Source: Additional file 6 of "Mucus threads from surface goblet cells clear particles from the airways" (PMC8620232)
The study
The authors image live, freshly opened pieces of pig airway to find out where the different mucus structures come from, how thick they are and how they move over the ciliated surface. They compare newborn wild-type piglets, newborn cystic fibrosis (CFTR-null) piglets and weaned pigs.

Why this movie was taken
It is one of the higher-magnification recordings, made to follow individual mucus structures. The sample is a pinned, explanted mid-trachea from a newborn wild-type piglet, viewed from the luminal side in buffer with a 20x water immersion objective and a colour camera. Red is the fluorescent lectin UEA1, which stains mucus made by surface goblet cells. In this study green is the lectin LTL, which stains mucus from submucosal glands; the caption names only UEA1, so what the greenish signal is here is unsure. Single panel with black side borders. No clock or scale bar is visible, and the frame interval and playback speed are not stated.

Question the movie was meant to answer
How do UEA1-stained mucus structures behave on the airway surface over time, and how, if at all, do they interact with one another?

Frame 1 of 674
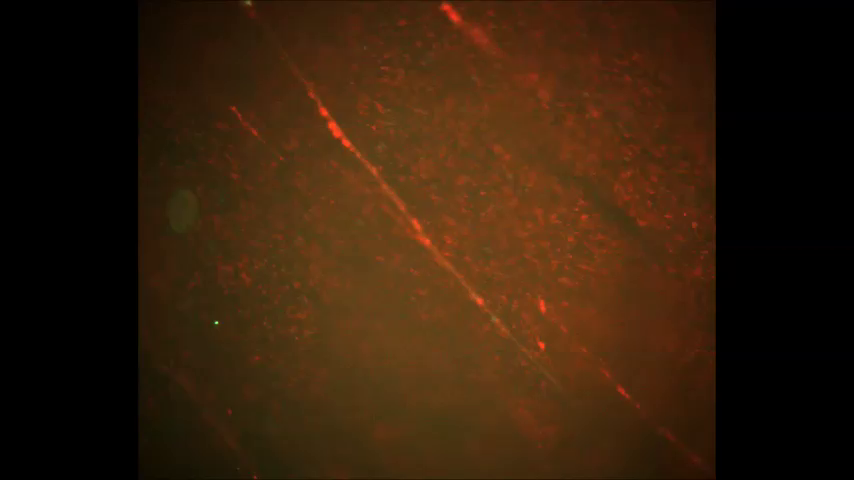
The ciliated lining of a newborn wild-type trachea carries long mucus strands over its surface, and UEA1, a lectin that binds fucose-bearing sugars, marks the goblet-cell mucus among them. In pig airways, submucosal glands extrude MUC5B-rich mucus as bundles, while surface goblet cells release MUC5AC-rich threads and sheets that can coat those bundles. Cilia normally sweep this material toward the larynx, and the moving strands gather particles on the way. The movie asks whether UEA1-stained structures travel independently or catch, merge with and pull on one another.

At the start, one long, taut strand crosses the epithelium, with UEA1-rich clumps spaced unevenly along a thinner, weaker-staining core. That pattern would fit goblet-cell mucus stuck to a gland-derived bundle, but the core's identity is unproven because LTL labelling is uncertain here. Several shorter or blurrier strands lie roughly parallel to it, suggesting that a common pull, probably ciliary transport, has aligned them; some are out of focus, so they sit at other heights or over a curved surface. Between them, the many small UEA1 specks are probably goblet cells with stored mucin, or freshly released mucus still at the surface. One frame cannot show whether anything is moving or tethered.

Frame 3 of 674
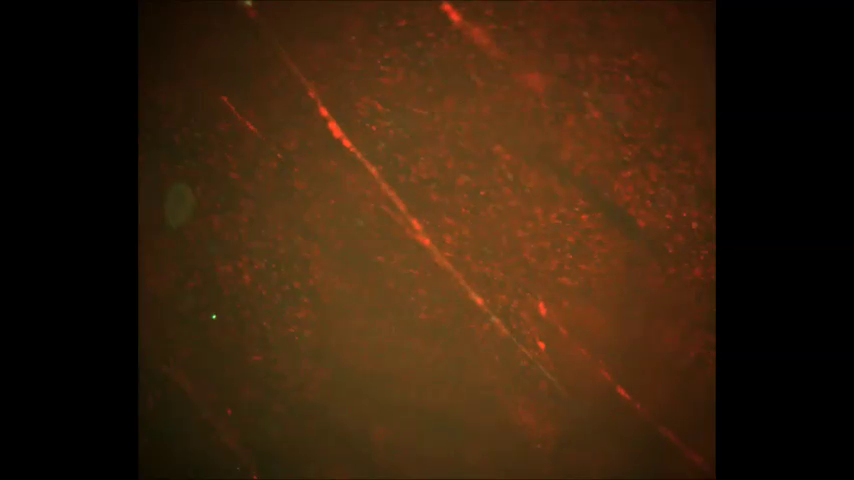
The mucus structures are not all travelling together: a short UEA1-stained thread slides over the epithelium while the long strand next to it holds its place. The thread's leading tip advances along its own axis, parallel to the long strand, and its rear moves less, so it may be stretching slightly. Two unattached particles nearby, a bright speck and a pale oval body, drift roughly the same way. The epithelial specks and the long strand's clumps stay put, so the whole explant has not shifted.

The thread is probably being carried by beating cilia, though flow in the overlying buffer could also move it. The long strand lies in the same tissue yet stays straight and still, which suggests it is anchored, perhaps at a gland opening or beyond the view, so that ciliary drag tightens it instead of moving it. A fainter side strand meets it near a UEA1-rich clump, a possible attachment, but no new contact forms here.

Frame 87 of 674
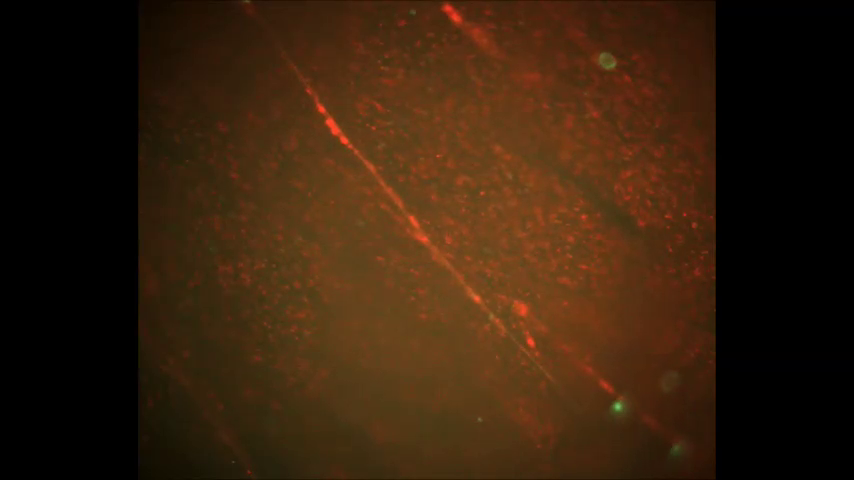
The epithelium keeps clearing loose material while the long strands resist transport. The short UEA1-stained thread has been carried off, and detached bodies cross roughly parallel to the strands, travelling farther in a few frames than the strands shift over the whole interval. The epithelial specks stay fixed, so this is transport over the tissue, by cilia or by the buffer they drive.

The neighbouring strand is not completely fixed: its UEA1-rich clumps shift sideways toward the long strand, mostly early, then creep. The clump at its end becomes broader and rounder while the next one lengthens, so tension is probably being redistributed along an elastic, partly tethered strand. The long strand moves only slightly, which supports firmer anchoring. A faint linking thread could be drawing the two together, but drag or a slipping anchor would also explain the swing. The gap narrows without a clear merger, and a bright particle now beside the neighbouring strand may only be passing.

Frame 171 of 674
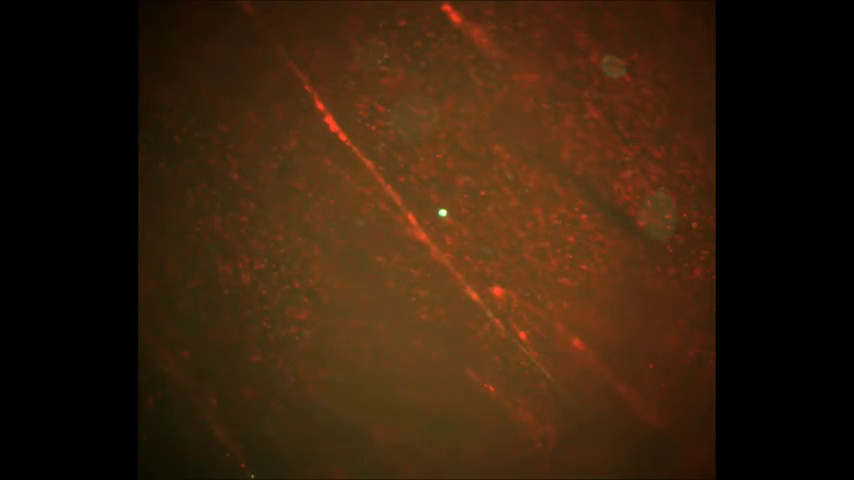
The loose UEA1-stained pieces now slide along the long strand rather than only swinging toward it, and they move at different rates. The neighbouring strand's end clump advances and compacts, and the clump beside the long strand moves only about a third as far, so the link between them lengthens. The elongated clump behind travels farthest, closing in from the rear as it blurs. I therefore doubt the earlier reading of these clumps as one taut strand; separate pieces joined or held by weak tethers fit better, and the slow clump may be sticking to the long strand.

A second UEA1-tipped thread enters from the upstream edge of the field, advances quickly in the same direction, then slows to a creep, as expected if an elastic tether tightened or adhesion increased drag. The long strand keeps the same slow creep as before, roughly a hundredth of the loose bodies' pace, so any contact transmits little force, and no fusion is visible. Most round bodies still sweep past, but one bright particle has nearly stopped over the epithelium near the long strand, perhaps caught on unseen mucus.

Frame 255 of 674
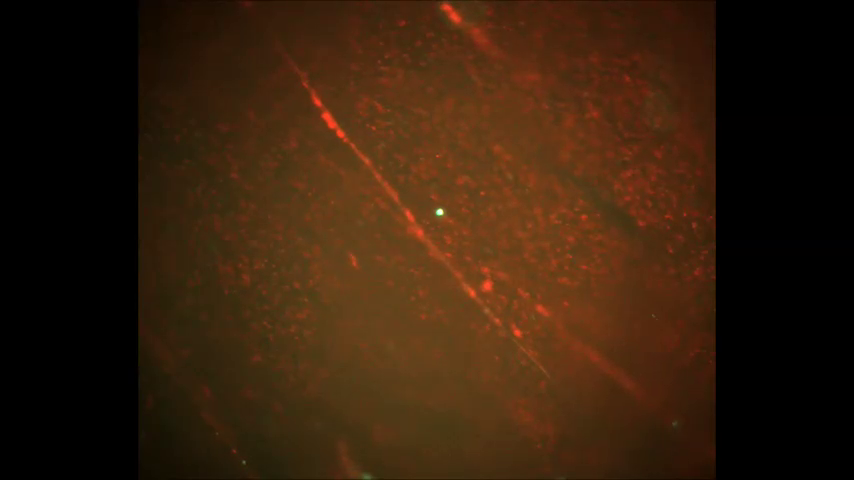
The second UEA1-stained thread changes from held to freely carried, which supports a tether that gave way. It first creeps, then draws out into a long thin line, then moves roughly five times faster, at about the pace of the pale bodies crossing farther off. The change takes only a few frames, and once moving the thread crumples and shortens, as an elastic mucin thread would after losing the pull that kept it straight. The attachment point is not visible, so its break or slip is inferred, and locally faster flow could also contribute. It passes beside the long strand without being caught.

The neighbouring clumps remain restrained. The rear one again gains on the others, moving somewhat more early on, while the one beside the long strand has slowed almost to the strand's own creep, as expected if it now sticks there. The end clump edges closer and grows a side lobe, perhaps from gathering slack mucus. The long strand creeps steadily and the bright particle stays nearly fixed, so transport here depends on attachment as well as flow.

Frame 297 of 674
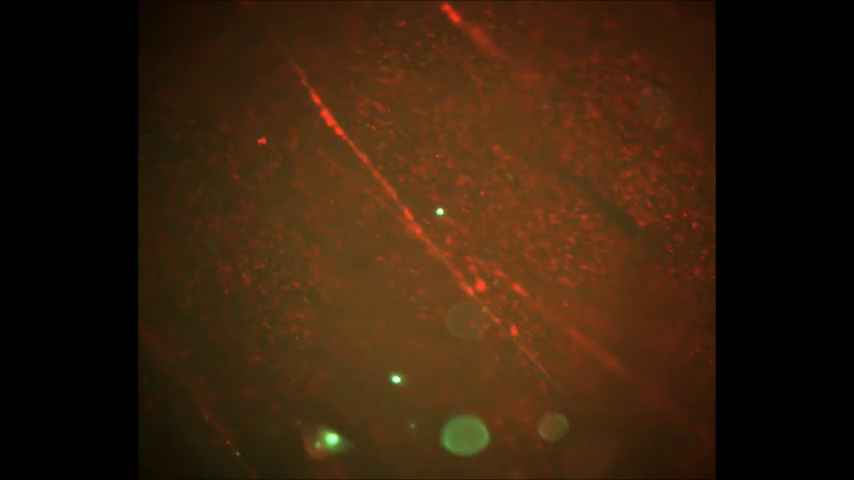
Attachment now sorts the traffic over the epithelium into fast, slow and almost fixed. The released UEA1-stained thread keeps travelling as a compact clump and speeds up toward the end, fitting the idea that it has lost its tether. A stained clump, only just visible at the upstream edge when the interval opens, moves into the field with bright particles on it, at roughly half the pace of an unattached bright particle nearby. Shared motion suggests the particles are stuck in the mucus, though their capture was not seen; a trailing tether or slower flow near the cilia could hold the clump back. A large pale body passes across the long strand without slowing or tugging it, probably at a higher level.

The rear clump beside the long strand advances steadily with its blurred tail, so they are probably one strand drawn lengthwise. It gains on the end clump, which edges closer to the long strand. Neither visibly fuses. The long strand keeps creeping along its axis at little more than a hundredth of the loose particles' pace, so it is strongly held back rather than fully fixed.

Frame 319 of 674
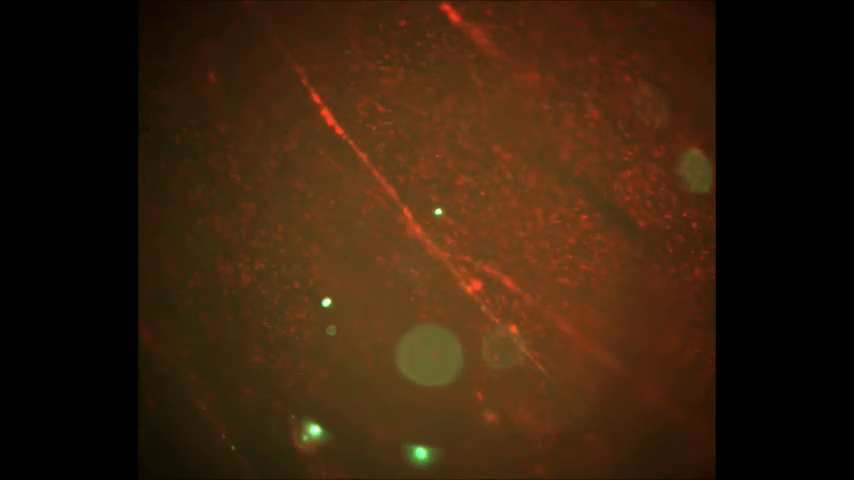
The anchored strand now seems to be gaining a side branch as its neighbour draws in. The end clump closes the last gap and meets the long strand, while the rear UEA1-rich clump slides forward and thins into a line that converges on the strand a little farther along. Earlier I saw no contact; this is the closest yet, though overlap at different heights remains possible. Neither piece detaches and the long strand barely moves, so sticking or entanglement is plausible, but fusion is unproven.

The stained clump carrying particles slows to a creep while a nearby loose particle keeps sweeping past, which favours a tightening tether or surface adhesion. Another stained clump enters and also slows, whereas the freed thread travels on quickly.

One small particle sharpens, then spreads into a ring, so the large pale bodies are probably out-of-focus particles that only seem to grow. Their rapid passage then suggests moving buffer above the mucus layer.

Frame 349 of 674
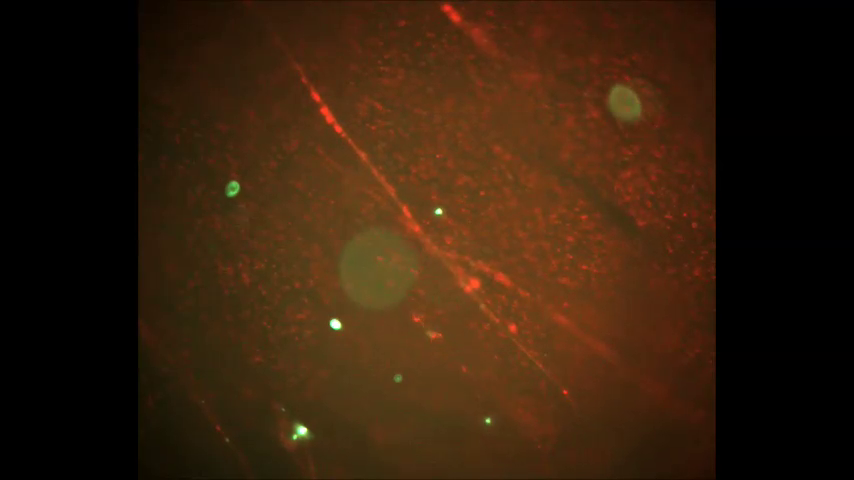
The side branch is holding: its UEA1-rich clump moves only slightly farther than the long strand itself and becomes more compact, while its leading thread still meets the strand. Shared motion favours sticking or entanglement over a chance overlap, but fusion remains unproven. Farther back, a small stained bead appears upstream of the strand's thin tail, joined to it by a fine line, and advances along that line at less than half the pace of loose particles. The line shortens as it comes, so the bead may be drawn in on a slack goblet-cell thread already stuck to the tail.

Two linked stained knots first move slowly, then about twice as fast, nearly matching loose particles. Those particles keep an almost constant pace, so stronger flow does not explain the change; a weakening tether or less drag on the knots fits better. The particle-laden clump only creeps, so it is still held.

Sharp loose particles outrun the blurred pale bodies. I therefore revise the earlier idea of fast buffer high above the mucus: flow seems faster nearer the surface, as expected if cilia drive it.

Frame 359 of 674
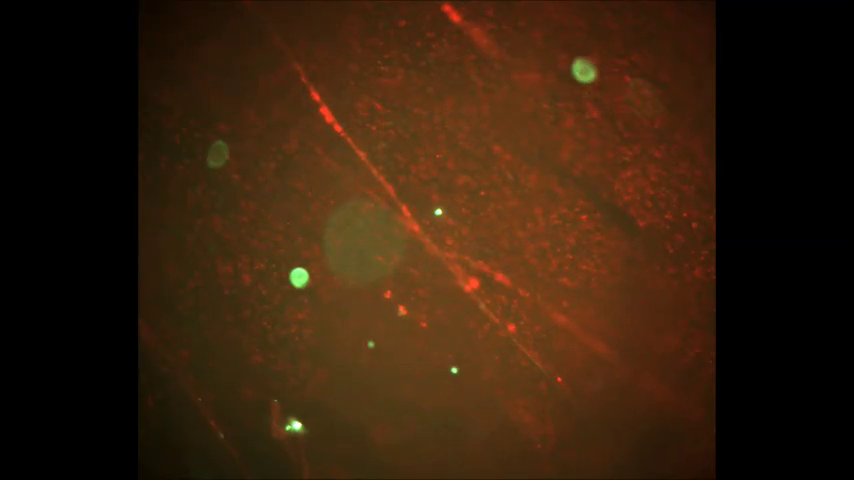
The UEA1-stained knots over the open epithelium travel in jerks, as mucus does when it catches and slips. The leading knot twice halts for a moment and leaps forward in between, while loose particles beside it glide evenly, so fluctuating flow cannot explain the stops. Brief adhesion to the surface, or tugs through the link to its partner, would. The halts are short: over the whole interval the knots cover about three-quarters of the loose particles' distance, and the gap between them opens and closes but ends almost unchanged. A smaller stained speck behind travels as fast as the quickest loose particles and almost halves its distance to the knots. Uneven holding could let small goblet-cell pieces catch up with one another, though no merger is visible yet.

The bead behind the long strand keeps closing on its thin tail but is slowing, now at about a third or less of the loose particles' pace, while the branch stays joined to the strand. The particle-laden clump moves roughly an eighth as far as loose particles, so it remains restrained. The largest blurred body still lags behind sharp particles, fitting faster flow near the cilia.

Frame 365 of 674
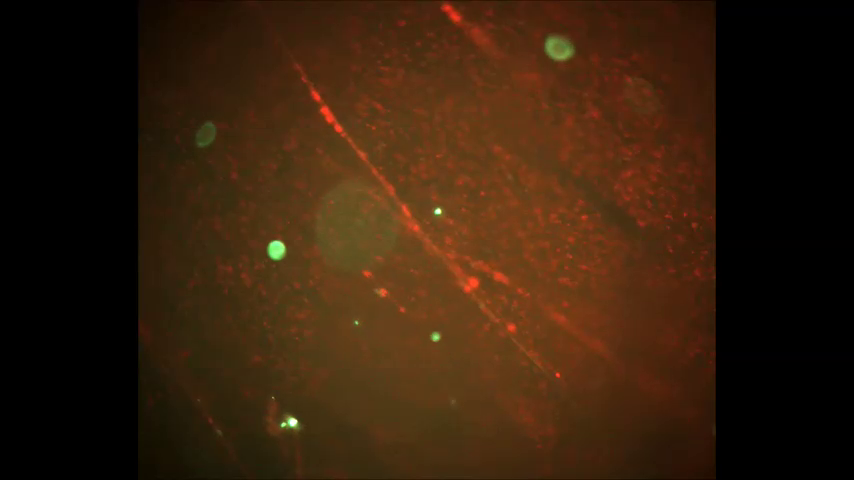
The UEA1-stained knots and the speck behind them now travel more evenly, so the halts of the leading knot were brief holds, not lasting attachment. All three move as a file at roughly three-quarters or more of the pace of most nearby loose particles, and the gap between the two knots widens slightly. Nothing has merged so far. Their similar speeds would fit beads on one thin, unstained thread, but separate pieces carried by the same flow would look alike. Their path also runs at an angle to that of the closest loose particles, perhaps because they ride at another level or feel a tether.

Firmer attachments persist. The long strand and its branch show almost no movement over so short a time, and the bright particle beside them stays caught. The stained bead slows further as it nears the strand's thin tail, to less than a fifth of the loose particles' pace, as if its own thread were coming to a stop against the strand. The particle-laden clump advances about a sixth as far as the faster loose particles.

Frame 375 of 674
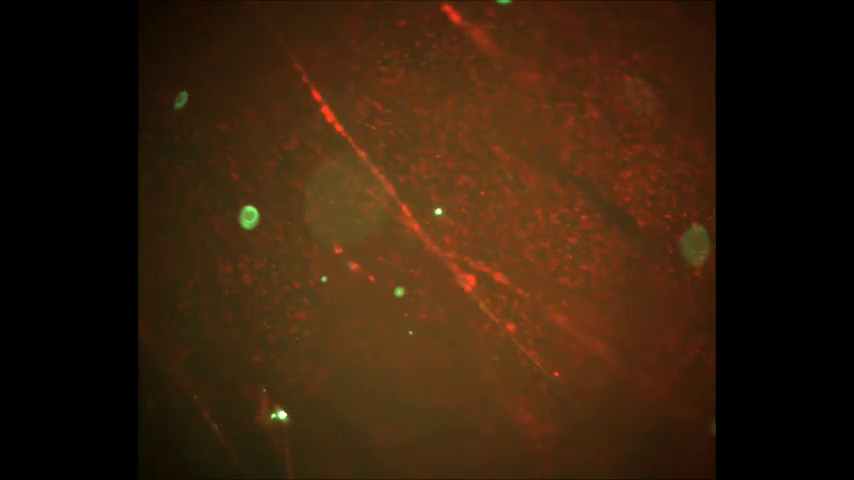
The three UEA1-stained pieces keep travelling as a flexible file, more slowly than the flow around them. They cover about two-thirds of the distance of the nearest loose particles. The leading knot first draws ahead, then lags as the two behind catch up, so the file ends shorter without merging. This would fit beads on a slack, unstained thread, but local drag on separate pieces could do the same. Their angled path is weaker evidence for a tether than I suggested, because a loose body beyond the long strand takes a similar heading, so flow direction may simply vary over the epithelium.

The particle-laden clump moves only about a fifth as far as loose particles. A faint thread runs back from it, the clearest sign so far of a trailing tether, though its anchor is not visible.

The caught particle stays put and the long strand hardly moves. The bead behind its thin tail has slowed to about a twentieth of the loose particles' pace, though it still moves faster than the strand, so it is being held but has not yet settled there.

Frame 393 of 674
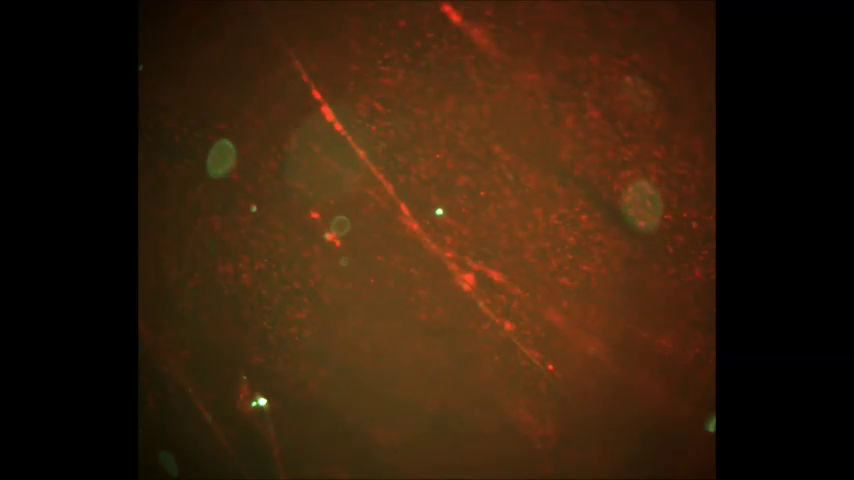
Two of the three travelling UEA1-stained pieces have now stuck together, while the file they form falls to less than half the pace of nearby loose particles. The leading knot brakes first and the middle one closes up. The rear speck then runs into the middle knot and stays against it, so I revise my earlier view that nothing had merged. The joined pair still shows two lobes, and it turns as a unit by the end, which suggests adhesion or entanglement rather than full fusion.

The leader then pulls ahead again, its gap to the pair reopening with a faint stained link between them. That is the best sign so far of a flexible mucin thread joining them. A loose particle overtakes the pair, crossing its edge while blurring into a ring, and is not caught, probably because it passes at another height.

The particle-laden clump covers about a quarter of the loose particles' distance, with its trailing thread still drawn out behind. The bead at the thin tail still gains on the long strand, but slowly, while the strand itself only creeps.

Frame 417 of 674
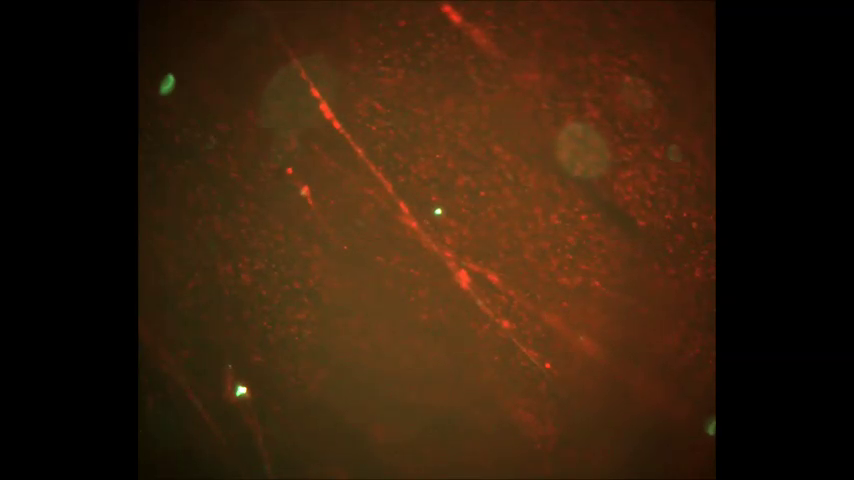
The two joined UEA1-stained pieces stay together under flow, which strengthens the case for adhesion or entanglement. The pair swings into line with its direction of travel, and its rear lobe draws out into a tapering tail, as a soft mucin thread under drag would. The leader keeps a nearly constant gap ahead of it, so the file now moves as a unit, at roughly half the pace of nearby loose bodies. A tiny stained speck follows on almost the same line, slightly slower, so its distance grows; it may sit on an unseen trailing thread that holds the file back, or may simply drift separately. A blurred particle overtakes the leader without being caught, again probably at another height.

The particle-laden clump covers about a quarter of the loose bodies' distance. Its trailing thread shifts sideways with it, so any anchor probably lies beyond the visible thread. On the long strand, the clump at the branch creeps forward and becomes narrower along the strand, but the strand itself barely yields.

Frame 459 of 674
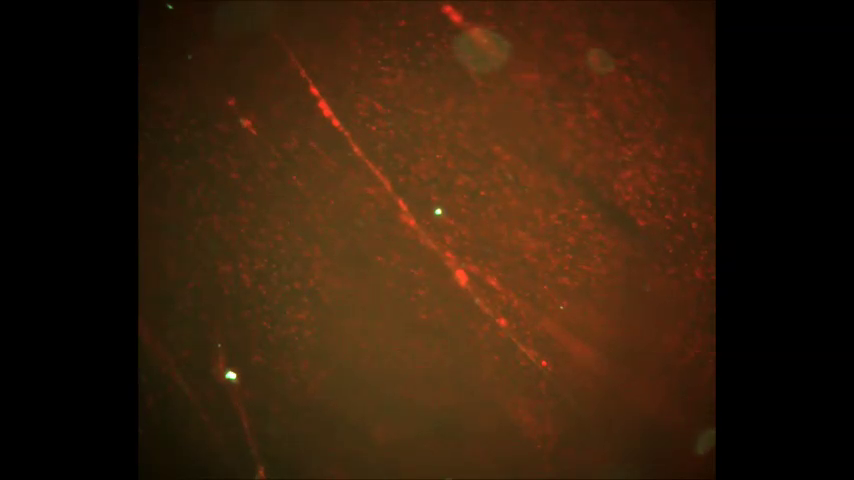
The UEA1-stained file stays together but travels like an elastic chain, not a rigid one. The leader almost stalls, the joined pair closes in behind it, and then the leader jumps ahead and reopens the gap. The pair never separates, so its adhesion survives this tugging. The file moves at roughly half the pace of small loose bodies for most of the interval, then quickens at the end as the leader blurs, perhaps because it shifts height as drag eases. The tiny following speck now nearly keeps its distance from the pair, weakening my earlier suggestion that it was falling behind. It may ride on the same unstained thread, although shared flow could also match their pace.

The particle-laden clump still creeps, covering about an eighth of the distance of a large loose body. A stained knot comes into view along its straight trailing thread, so the thread extends farther upstream, and any anchor is still out of sight.

The bead at the thin tail no longer slides toward the long strand: bead, tail clump and strand now creep forward nearly the same small distance. Lasting shared motion is the clearest evidence yet that the strand has picked up this piece and carries it.

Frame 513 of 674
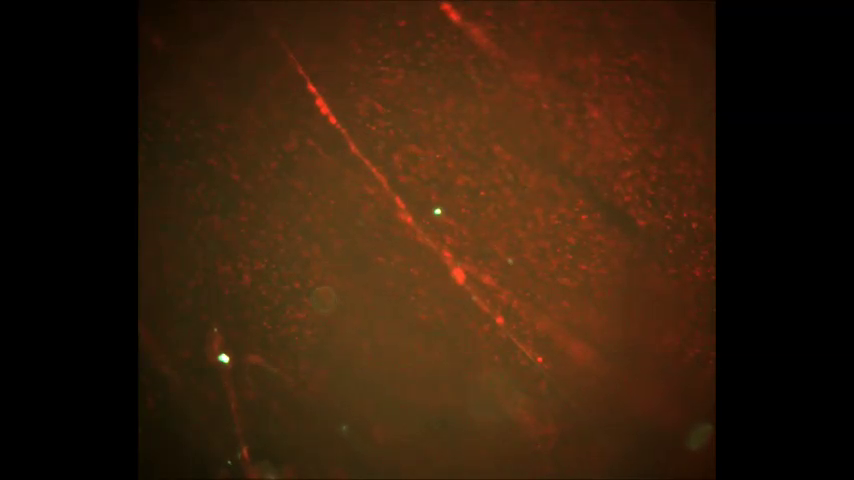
The cilia-driven surface keeps delivering slack goblet-cell threads, and these travel more slowly than loose bodies. The UEA1-stained file leaves the view still moving steadily at roughly half the pace of a free, ring-shaped particle, but it blurs, so I can no longer tell whether its joined pair stays together.

A faint stained thread passes beside the caught bright particle at nearly the free particle's pace, then curls into a loop and slows near the long strand. Its front has probably met drag or an unseen tether, letting the rear catch up; contact with the strand is not visible. Another blurred, bent thread closes on the particle-laden clump without yet meeting it.

That clump still creeps, at about a tenth of free pace, and the knot on its trailing thread keeps almost the same distance behind. The pair shifts without obvious stretching of the thread between them, so restraint must come from farther upstream or from drag along its length. The long strand and its branch also creep slightly together while the caught particle stays fixed, so the strand's anchoring yields a little.

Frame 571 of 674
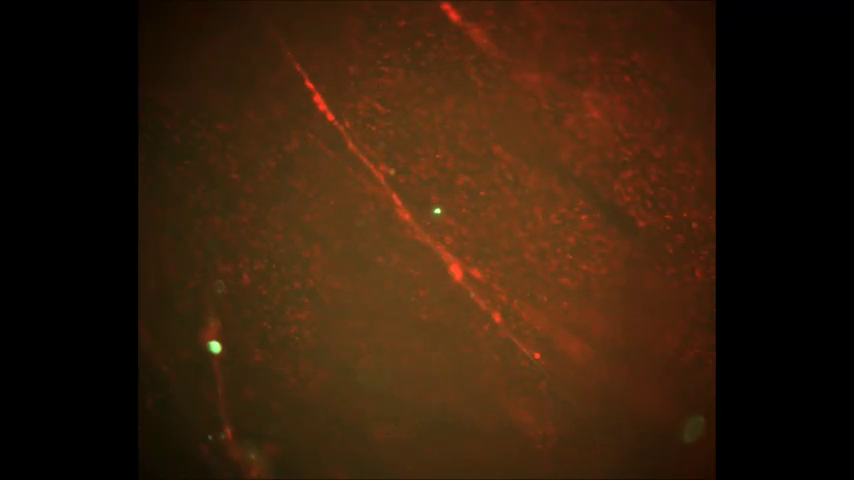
Goblet-cell material is being gathered in two places at once. The bent UEA1-stained thread overtakes the slow particle-laden clump, folds against its front edge and, by the end, can no longer be told apart from it. It stays attached while a loose particle sweeps past the same place, so adhesion or entanglement is likelier than overlap, though full fusion is unproven. The clump covers under a tenth of that particle's distance, while the knot behind moves nearly twice as far as the clump, shortening the thread between them by about a tenth. I therefore revise the idea that restraint lies only upstream or along the thread: drag or sticking at the front also contributes. Another stained mass with particles follows the knot.

Beside the long strand, the looped thread swings inward, straightens and comes to lie along the strand. A pale particle follows it on nearly the same path, slows abruptly on reaching the thread's rear end and then creeps with it. The thread first lost speed at its leading end, which would let the rest swing round onto the strand; its own attachment point is not visible. A fainter wisp alongside passes on without stopping. The strand and branch creep together past the fixed bright particle.

